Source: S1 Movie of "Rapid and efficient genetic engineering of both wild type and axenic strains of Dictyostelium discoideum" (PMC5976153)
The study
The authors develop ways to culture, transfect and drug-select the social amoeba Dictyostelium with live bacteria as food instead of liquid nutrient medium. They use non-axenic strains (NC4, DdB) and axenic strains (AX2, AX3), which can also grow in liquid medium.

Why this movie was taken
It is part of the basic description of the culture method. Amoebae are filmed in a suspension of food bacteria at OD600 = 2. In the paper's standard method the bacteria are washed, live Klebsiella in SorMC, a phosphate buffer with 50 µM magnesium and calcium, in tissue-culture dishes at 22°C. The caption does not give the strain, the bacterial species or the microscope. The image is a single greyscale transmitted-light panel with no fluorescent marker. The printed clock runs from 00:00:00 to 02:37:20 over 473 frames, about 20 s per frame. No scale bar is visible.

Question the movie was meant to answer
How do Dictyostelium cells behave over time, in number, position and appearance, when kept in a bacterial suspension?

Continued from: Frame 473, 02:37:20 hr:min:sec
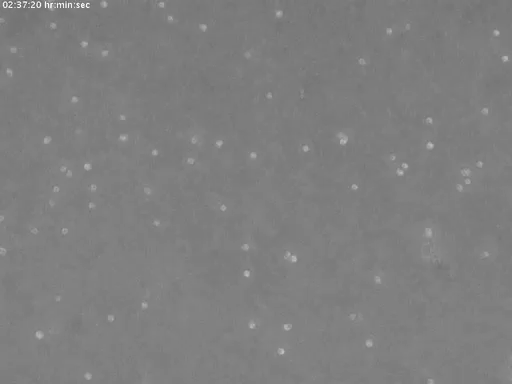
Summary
*Dictyostelium* amoebae settle through the bacterial suspension, grip the dish, crawl with actin-driven pseudopods and divide. In other work, they also engulf bacteria and use them to fund growth. About twenty cells are in view at 00:00:00. The count doubles by 00:09:20 as single cells and small clumps land and spread out, then levels in the mid-fifties by about 00:18.

Settled cells crawl in different directions, typically about one cell width a minute, or perhaps 8–14 µm/min if they are about 10 µm wide. About twenty divide in a repeated sequence: a bright, round cell almost stops for minutes, dims, stretches and yields two small touching bodies that later crawl apart (00:13:20, 00:24:20, 00:57:00, 01:16:40, 02:29:20). The count reaches about seventy by 01:03:40 and about eighty near the end. Other contacts are brief, and even a five-cell group at 01:57:20 is gone by 02:02:20. Overlapping cells can imitate cleavage, as at 01:14:40.

Amoebae also visit a soft clump, possibly bacteria, which changes shape and place when they touch it (00:29:00, 00:31:20, 02:27:20).

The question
The movie answers this well for number and position. Settling causes the early rise. Later, cells entering and leaving across the edges balance, roughly 150–180 each way, so the rise from about 55 to 80 between 00:42 and 02:30 comes mainly from division. It corresponds to doubling in about three and a half hours, close to the 4 h reported for amoebae grown on bacteria [PMC7039707]. Cells stay dispersed and motile, without lasting aggregation. Appearance changes from blurred rings to compact crawling cells, with rounding and splitting at division.

Bacterial uptake and clearance are unresolved here. In the paper's higher-magnification movie of cells among *Klebsiella*, the bacteria thin markedly. Without a matched bacteria-free control, this movie cannot show that food causes the behaviour: axenic cells in the paper's buffer movie also crawl with no visible bacteria.

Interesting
1. Divisions are clustered. About ten fall between 00:40 and 01:00 and none is found in the next thirteen minutes, whereas a steady four-hour cycle predicts about three in the first interval and two or three in the second. Shared handling may have partly synchronised the cells. Confidence: moderate, from one field. Test: several fields with a nuclear marker, with and without a preceding starvation or density arrest.

2. Mother cells stop and daughters wait. Before division, most cells move about a quarter as far per minute as the population. Daughters stay nearly touching for about two minutes, then reach three cell widths or more by about four to five; two pairs take over five (for example 01:13:20 onward). Final severing and renewed traction may set the delay, as adhesion is needed for the last cut in other work [PMC5735089]. Confidence: good for timing, low for mechanism. Test: myosin II and nuclear markers on surfaces of different adhesiveness.

3. Amoebae may move the clump. It shifts inward at 00:31–00:36 and leftward at 02:27–02:31, both with cells on it, and keeps its place when it is almost unvisited (about 01:24–01:50). Fixed marks rule out stage drift, but local flow remains possible. Confidence: good for movement, moderate for cause. Test: fluorescent bacteria, flow-tracking beads and actin inhibition.

